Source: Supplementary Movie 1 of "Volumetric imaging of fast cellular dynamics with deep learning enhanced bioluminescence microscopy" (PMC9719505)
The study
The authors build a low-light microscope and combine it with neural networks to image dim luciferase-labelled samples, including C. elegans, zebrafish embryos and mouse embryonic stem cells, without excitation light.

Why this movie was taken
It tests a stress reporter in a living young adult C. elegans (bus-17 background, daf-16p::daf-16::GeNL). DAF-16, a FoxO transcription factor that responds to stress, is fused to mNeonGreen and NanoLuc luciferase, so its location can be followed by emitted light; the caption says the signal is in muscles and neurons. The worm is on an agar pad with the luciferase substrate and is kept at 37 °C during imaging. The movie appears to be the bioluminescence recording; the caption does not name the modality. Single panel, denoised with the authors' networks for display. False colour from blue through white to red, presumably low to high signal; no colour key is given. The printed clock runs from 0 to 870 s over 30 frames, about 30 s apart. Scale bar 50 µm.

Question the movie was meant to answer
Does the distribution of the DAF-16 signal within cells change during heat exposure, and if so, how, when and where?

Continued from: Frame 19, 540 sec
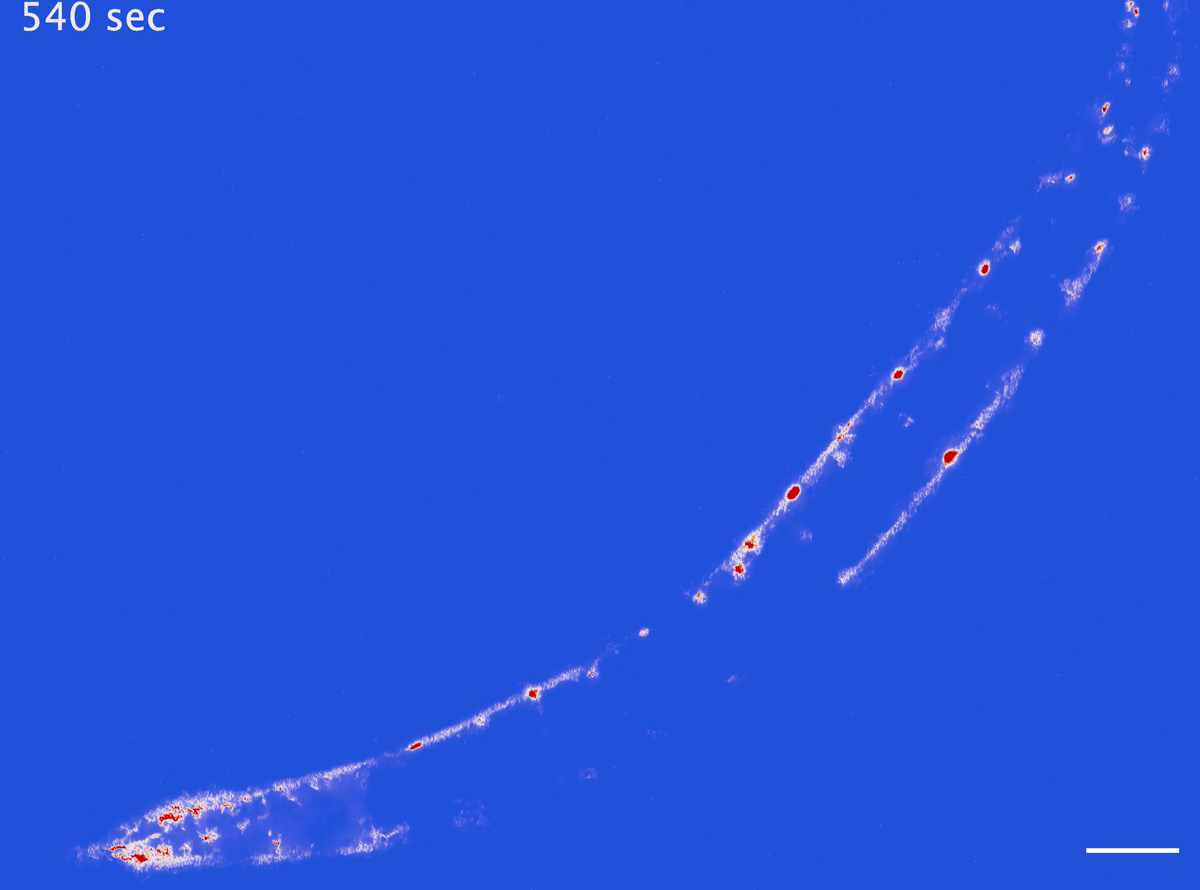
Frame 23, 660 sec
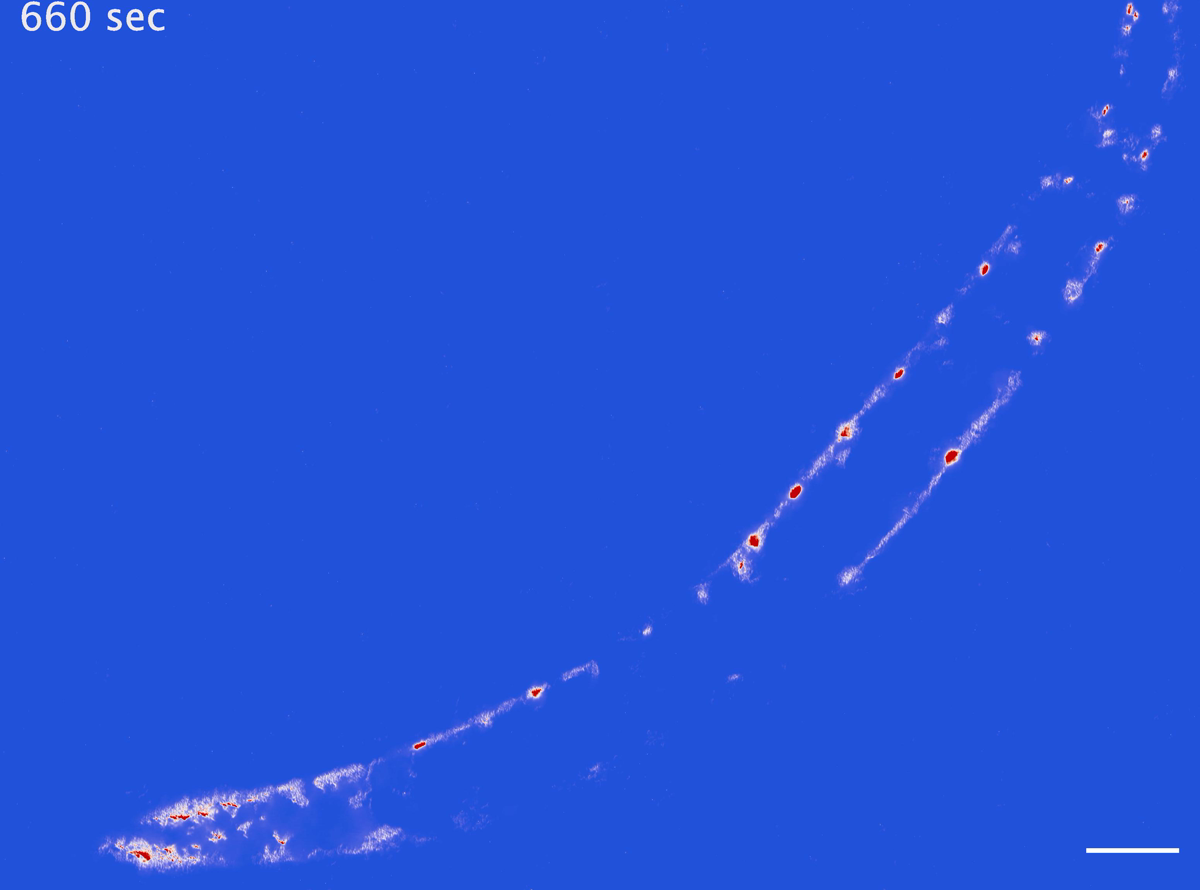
DAF-16 signal gathers in late-appearing muscle nuclei while the early ones persist. In the band with the most nuclei, a diffuse patch midway between two established nuclei, about 43 µm from each, gathers from about 600 s into a compact bright core within a paler halo, probably a nucleus filling from the surrounding cytoplasm. Both large ovals persist, the two bodies farther from the head stay put and narrow slightly, and the worm as a whole dims by almost a fifth, so a general rise in light output cannot explain the new one.

Nearer the head, one of the paired bodies enlarges and rounds by 630 s while its neighbour dims. The new body shows the same pattern: the inner-face spot about 12 µm from it fades as it gathers. These late bodies also alternate with the early ones along the band, which fits the second row of cells in the muscle quadrant. Later import in that row is possible, but a slow roll or focus change that brings one set of nuclei into view as another leaves would look alike. The dimming is therefore not good evidence of export, nor the stagger of cell-by-cell timing. Cytoplasmic streaks thin further but remain.

The head draws back by a further 3–4 µm and its bright masses reshape, leaving neuronal relocation unresolved.

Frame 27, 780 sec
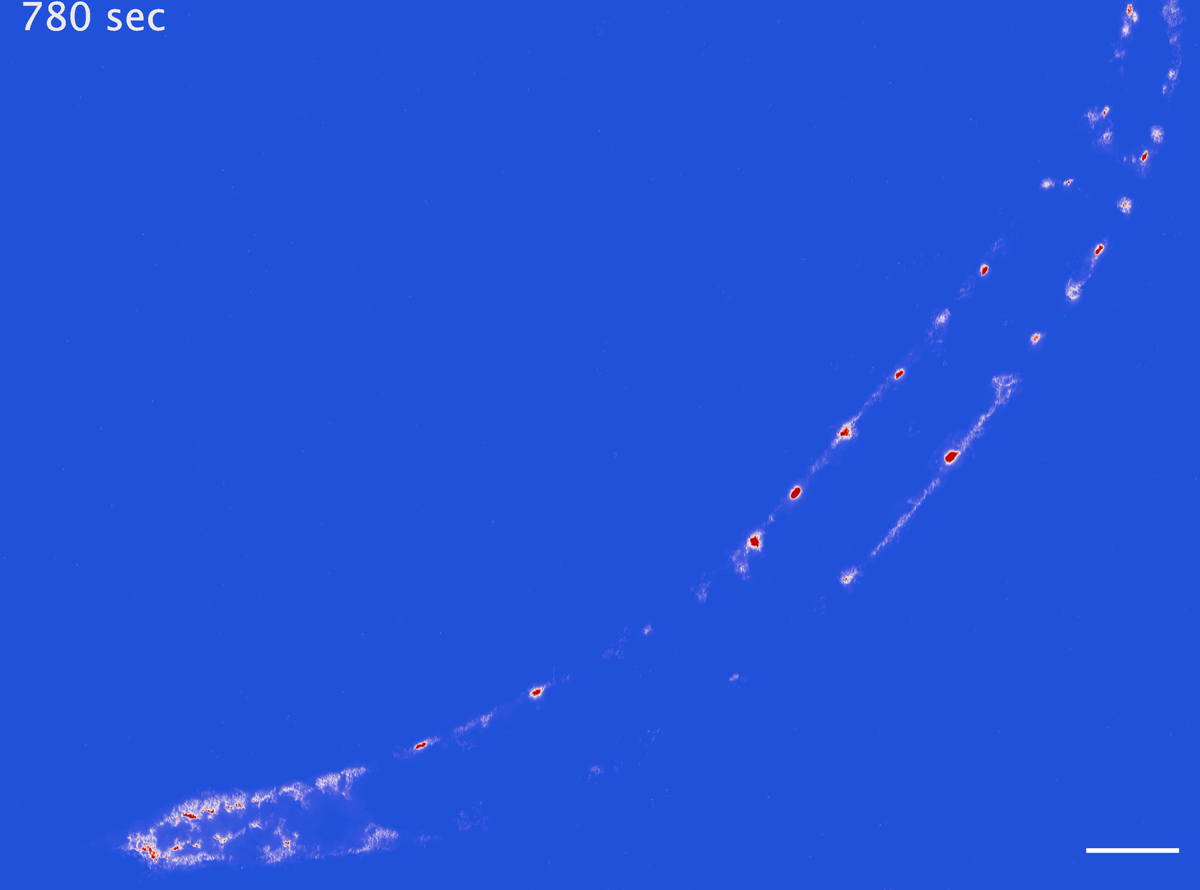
DAF-16 signal is now most distinct in nuclei across much of the body-wall muscle, as the cytoplasmic signal runs down faster than the nuclear signal. The large ovals and the two compact bodies farther from the head keep their positions. Meanwhile, the streaks linking them thin gradually and are patchy by 780 s, including near the head, where one cytoplasmic segment almost disappears beside a persistent nucleus. The late-filling nucleus keeps its core within a shrinking halo. In the opposite band a diffuse patch tightens to a small body, but its core hardly brightens, so loss of the surrounding signal explains this as well as import does.

No clear new nucleus appears. Both large ovals and one of the compact bodies lose about a fifth of their bright area, the other somewhat less, and the worm's displayed signal falls by nearly a quarter. The dimmer of the paired bodies loses its bright core by 690 s without recovering. Falling substrate or luciferase output therefore probably accounts for part of the cytoplasmic loss, and display saturation could hide more dimming in the brightest nuclei.

The head pulls back by another 3–4 µm while the nearest muscle nuclei hardly move, and its masses break into beads. Some may be neuronal nuclei, but movement prevents a firm reading.

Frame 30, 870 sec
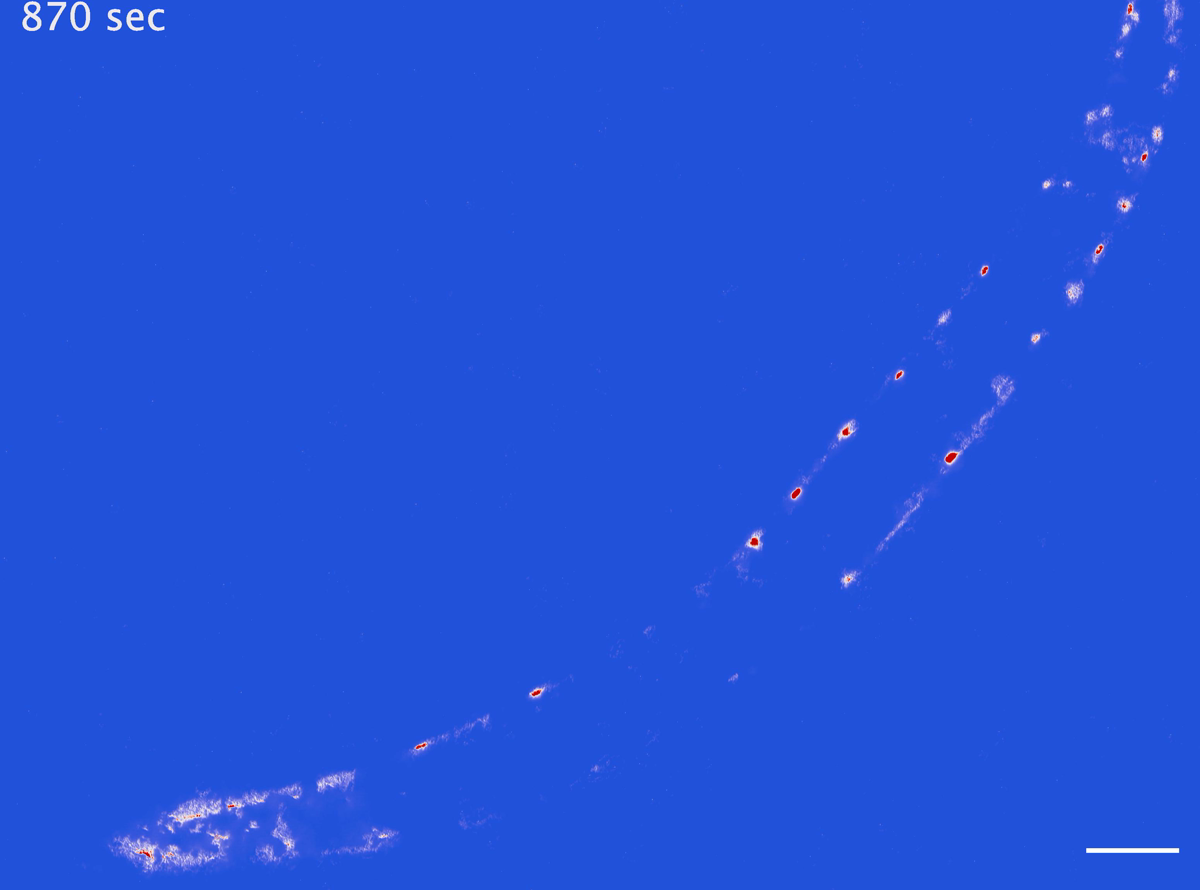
DAF-16 remains visible in the muscle nuclei that already held it, while the cytoplasm around them keeps losing signal and no clear new nucleus appears. The large ovals and the two nuclei nearest the head keep their places. Beside the opposite band's large oval, the long cytoplasmic streak breaks up, and the thin signal between two nuclei in the other band almost vanishes. Continued import may contribute, but most nuclei shrink or dim as well, one large oval by about a fifth, so falling light output probably explains much of the loss.

The head stops drawing back: most of its landmarks hold within about 1 µm, although its front edge reshapes. Several of its bright beads still dissolve, which weakens my suggestion that they were neuronal nuclei.

Overall, the movie supports gradual nuclear accumulation of DAF-16 at 37 °C, beginning within the first few minutes in some muscle cells. Others show bright nuclei only later, by later import or by coming into focus. Cytoplasmic signal persists in places and neuronal relocation remains unresolved. In other work nuclear localisation alone is not enough to activate DAF-16 fully [PMC2993804], so target-gene activation is not shown.

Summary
DAF-16 shuttles between cytoplasm and nucleus. In unstressed worms, insulin-like signalling through AKT is known to favour its cytoplasmic retention by 14-3-3 proteins [PMC2993804]; heat shifts the balance toward nuclear accumulation, seen within 15 min at 35 °C in other tissues [PMC3441721]. At 0 s, the reporter mostly fills long stretches of body-wall muscle, consistent with a largely cytoplasmic pool. Compact, nucleus-like bodies begin to stand out at about 60 s. Around 150 s a stretch of muscle shortens by about 8% and recovers by 180 s, disturbing their contrast. From 180 to 300 s, with the midbody nearly still, several become distinct ovals. Early bodies then hold their positions, and others form between them by about 600–660 s. By 870 s, discrete bodies dominate the midbody muscles, with some cytoplasmic streaks remaining. Relocation of existing protein best explains the new bodies, since it needs no new synthesis. However, the worm's displayed signal falls by about two thirds, and from about 300 s even the large ovals shrink, so falling light output probably explains much of the later cytoplasmic loss. The bright head masses fragment and dim without resolving into clear nuclei, and the head draws back by about 20 µm.

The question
Partly answered. In body-wall muscle, DAF-16 changes from long, mainly cytoplasmic bands to compact, probably nuclear bodies. The 0, 300, 660 and 870 s frames show this best. The change starts within a few minutes and is extensive but incomplete by 870 s. Bodies that stay bright or newly form while adjacent cytoplasm dims argue against uniform signal loss. Whether cells respond at different times is not settled, because later bodies could also have come into focus. The movie does not settle relocation in neurons, because the head moves and its cells are not resolved. It also has no nuclear marker or unheated control, so it cannot show that heat caused the shift, and display saturation and falling light prevent measuring nuclear gain.

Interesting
First, nuclei in one band appear in two alternating sets, about 40 µm apart: one by about 330 s, the other near 540–660 s. The late ones gather as inner-face spots 12–16 µm away fade. The two rows of cells in a muscle quadrant may import DAF-16 at different times, or the worm may roll slowly so that one set of nuclei leaves focus as the other enters. I am confident of the pattern, unsure of its cause. A nuclear marker with volumetric imaging would separate these, and repeating it with reduced DAF-2 signalling would test the role of insulin signalling.

Second, the head draws back by about 20 µm between 120 and 780 s, while midbody nuclei stay within a few micrometres, so the front of the worm shortens. Sustained muscle contraction is one possibility, since longer heat at 35 °C raises muscle calcium in other work [PMC5560802]; water loss or withdrawal are others. I am fairly confident of the movement, not of its cause. Imaging muscle calcium and body length with and without heat would test it.

Third, head tissue keeps diffuse signal at 870 s, when most midbody cytoplasm has dimmed. Neurons or head muscles may retain more cytoplasmic DAF-16 or receive more substrate, or overlapping cells may hide nuclei. I am confident of the contrast but unsure of its meaning. Muscle-only and neuron-only reporters, with nuclear markers, would test this.

